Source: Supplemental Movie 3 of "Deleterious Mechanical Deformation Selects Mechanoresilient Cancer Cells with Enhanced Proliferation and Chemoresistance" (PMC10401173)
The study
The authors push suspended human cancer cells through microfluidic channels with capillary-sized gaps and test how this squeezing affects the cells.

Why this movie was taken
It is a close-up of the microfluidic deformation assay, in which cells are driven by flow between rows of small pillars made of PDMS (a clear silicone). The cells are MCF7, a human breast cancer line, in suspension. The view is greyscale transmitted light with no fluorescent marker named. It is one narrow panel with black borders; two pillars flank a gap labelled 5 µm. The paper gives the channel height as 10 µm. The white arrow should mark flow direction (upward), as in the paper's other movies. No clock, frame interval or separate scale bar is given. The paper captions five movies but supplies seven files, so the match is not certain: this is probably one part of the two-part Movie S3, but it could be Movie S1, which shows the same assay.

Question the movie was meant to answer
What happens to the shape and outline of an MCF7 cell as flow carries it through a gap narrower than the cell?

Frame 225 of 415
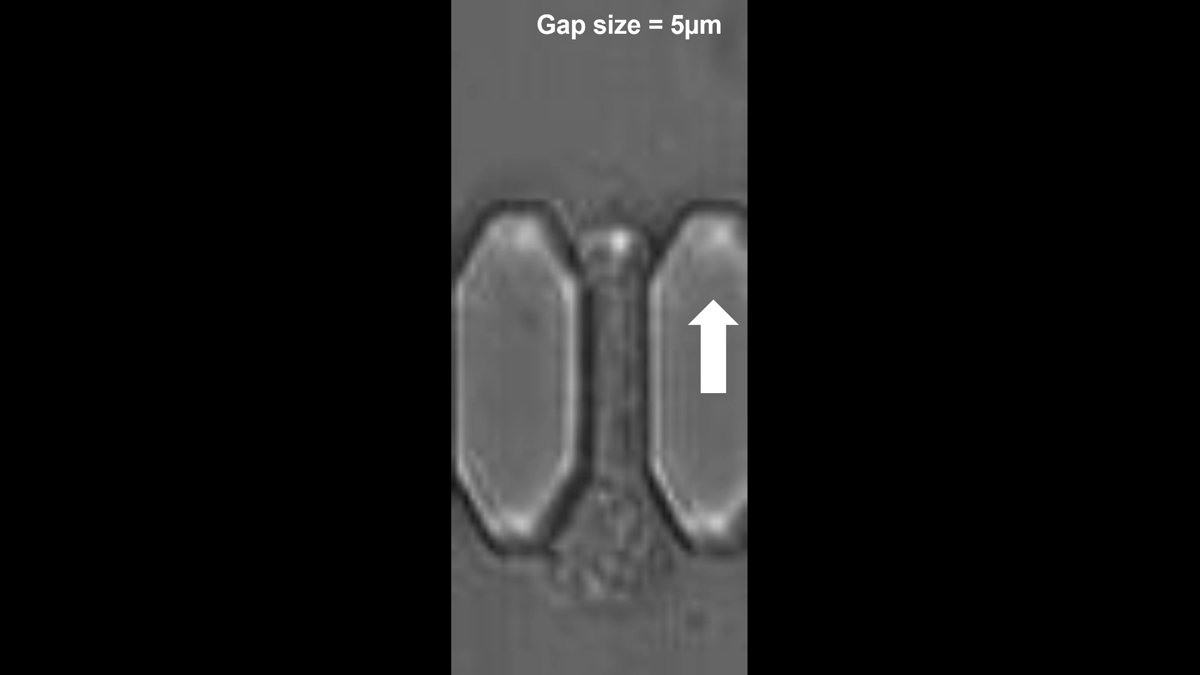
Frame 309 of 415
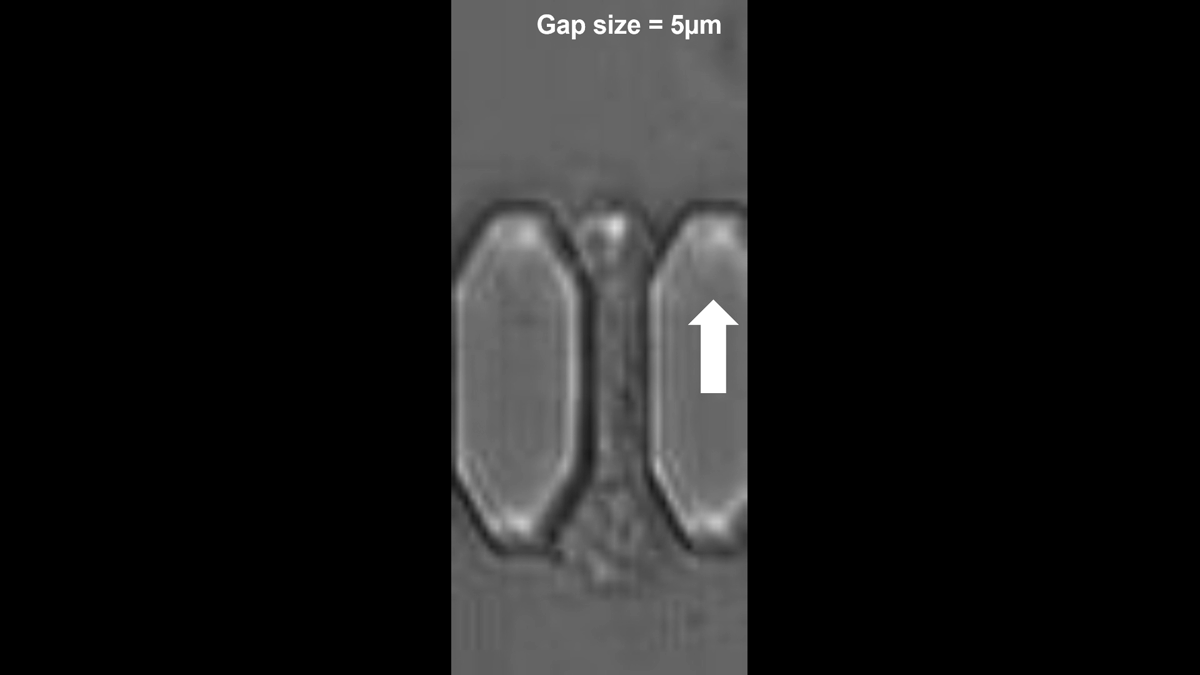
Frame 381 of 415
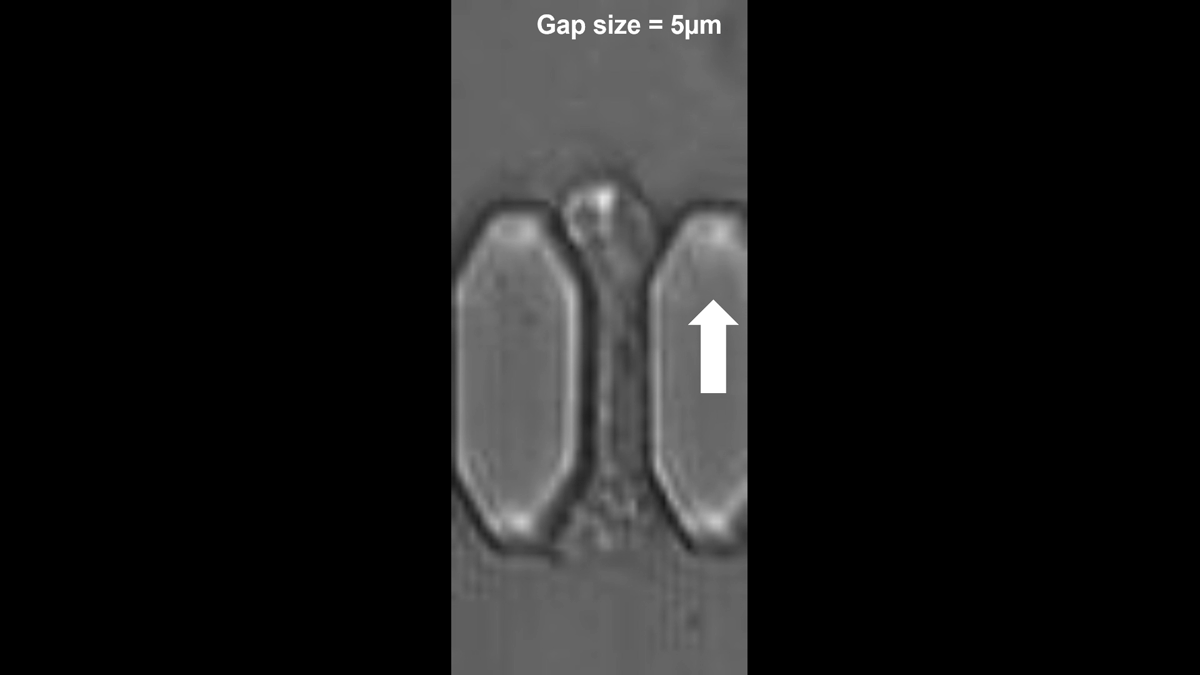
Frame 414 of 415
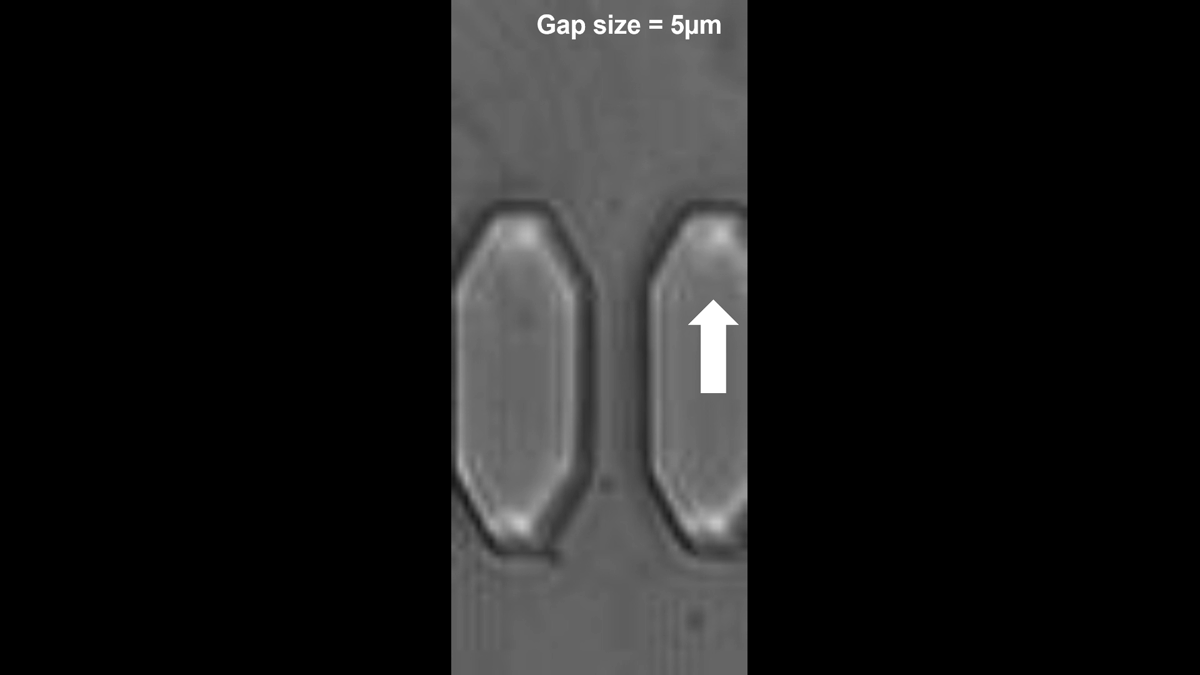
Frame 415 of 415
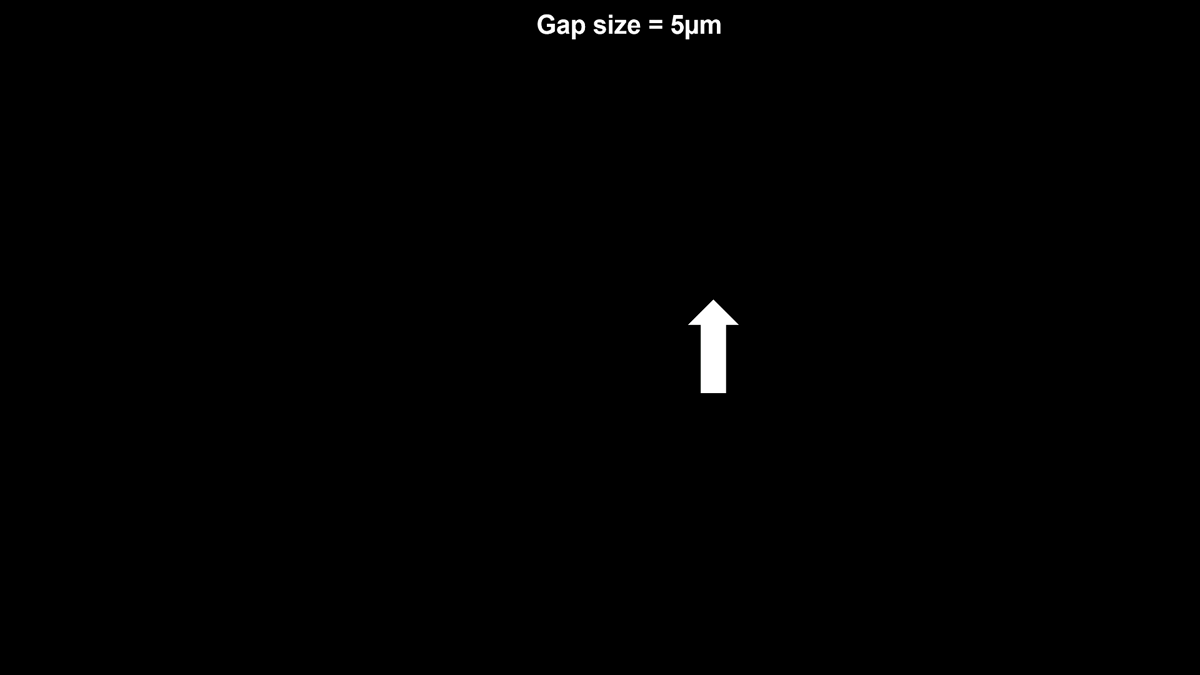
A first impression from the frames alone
Abrupt forward slip after the slowest creep, then a lasting faster pace. Seen: head and rear jump together by about a tenth of a gap width within about four frames. The pace then stays three to four times higher instead of returning to the earlier creep. Known: viscoelastic creep under steady load should decay smoothly, so a step followed by a new pace needs a change in resistance or load. Inference: a stiff part (possibly the nucleus) cleared the entrance, a wall contact failed, the cortex or cytoskeleton yielded locally, or pressure rose as neighbouring gaps plugged or cleared. Because head and rear move together, this looks like release of the whole column and not a bleb inflating at the front.

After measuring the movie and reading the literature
Squeezed cancer cell lurches forward, then moves faster
In one movie, a breast cancer cell creeping slowly through a narrow gap suddenly slid forward by roughly half a micrometre, front, middle and back almost together, and then kept moving faster, with a second lurch before it popped out; why is not known.

What could not be tested comes first: there is no pressure record, neighbouring gap, time stamp or nuclear marker, so the cause is open. The count is one cell in one movie, with two bursts; none of five other movies shows a verified repeat.

A breast cancer cell is driven into a 5 µm gap between two pillars. Its front passes the narrow part early, and for hundreds of frames it creeps forward while its rear drains into the gap. The first reader saw a lurch near frame 353 and a faster pace afterwards. Both are real.

The whole device wobbles by about ±2 pixels every 27.6 frames. With the wobble removed, the tip advances 7.1 pixels and the rear 8.0 between frames 352 and 357, mid-column material about 9-11, and three pillar controls at most 0.25. If rim to rim is 5 µm, the ends moved 0.4-0.46 µm. The excess is about nine to thirteen times the tracking scatter and above any earlier burst. The wobble keeps its phase through the lurch, so a cut is very unlikely.

The pace afterwards is 3.6 times higher at the tip, 2-3 times elsewhere. It eases, then climbs, and a second burst follows near frame 397. The slowest creep ended before the slip, with a mild tip speed-up at 330-344. Some later speed-up is ordinary: the micropipette movie shows the same final rush.

All eight tracked features moved within about a frame, which argues against a front bleb. So resistance fell, or load rose, for the whole column. Release of wall contact as the rear reaches the pillar feet (about 35%) and a pressure change from neighbouring gaps (about 35%) are equally credible. Two measurements count against a held rear: it crept steadily, and faster than the tip, before the slip; and a corner strand gave no stepwise signal. For pressure, the paper chose constant volume flow, but gap width did not change. The nucleus or cytoskeleton is untestable.

The rupturing cell barely moves, the micropipette track could not reveal a slip this small, and the array movie is too coarse. One lamin movie shows step-like nuclear advances under unknown pressure.

The passages, Figures S1 and S3 and captions I read do not report this; the main figures were not viewed. The nearest papers opened treat friction and entry time. Real, but n = 1, expected in kind and of modest interest.

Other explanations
1. Driving pressure or flow change as nearby gaps plug or clear (about 35%, equal to the named cause). For: whole-column motion; two bursts; the paper chose constant volume flow, described as not sensitive to clogging, so pressure should vary with clogging (inference; mode used for this movie not stated in what I read). Against: no gap-width change, but its sensitivity to pressure is unknown. One gap in view.
2. Stiff internal part such as the nucleus clearing the entrance, or cytoskeletal yielding (about 20%). No marker, and no discrete body is seen crossing at 353-357. Untestable.
3. Front bleb (under 2%). Against: rear and granules move as far and at the same time.
4. Dropped frames, cut or stage movement (under 3%). Against: still controls, continuous wobble phase, motion over 3-4 frames.
5. Smooth geometric run-away alone (about 5%). Explains much of the later speed-up, and a mild rise before the slip favours it, but not a peak of about 2.5 px/frame followed by a lower pace.

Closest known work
Nearest opened: PMC4585905 (passages only): transport of MCF-7 and other cells through micropost gaps depends on stiffness AND cell-surface friction. Same ingredient; a population trapping measure, no single-cell slip in the passages.
PMC10786721 (opened, passages): high-speed entry of breast cancer cells including MCF-7 into PDMS constrictions, summarised by entry time and elongation; no slip in the passages read.
PMC10366299 (opened, passages): model of cancer cell transit with stiff nucleus, cell not touching the wall.
Not opened: PMC8877651, PMC9803713, PMC11047832 (search results); Byun 2013, on deformability and surface friction (seen only as a reference in PMC10786721).
Left as new: only the frame-by-frame record of one cell's step and second burst. The searches were few and open-access only.

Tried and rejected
Dropped or repeated frames, and pillar wobble as an internal clock: no fault found. Stage wobble as cause of the step: no, controls within 0.25 px. Gap width as a pillar-deflection test: unchanged; ±2 px scatter in some windows looks like rim-detection failure. Breaking rear strand: not stepwise. Rear held before slip: came out against. Rear-first order, claimed in my first draft, withdrawn as within tracking noise. Slip search in the micropipette movie: too noisy. Rupture-movie wobble also has period about 27.6 frames, suggesting the same frame rate; absolute time unknown. A check was an empty script; a check failed at registration and was redone in a check.

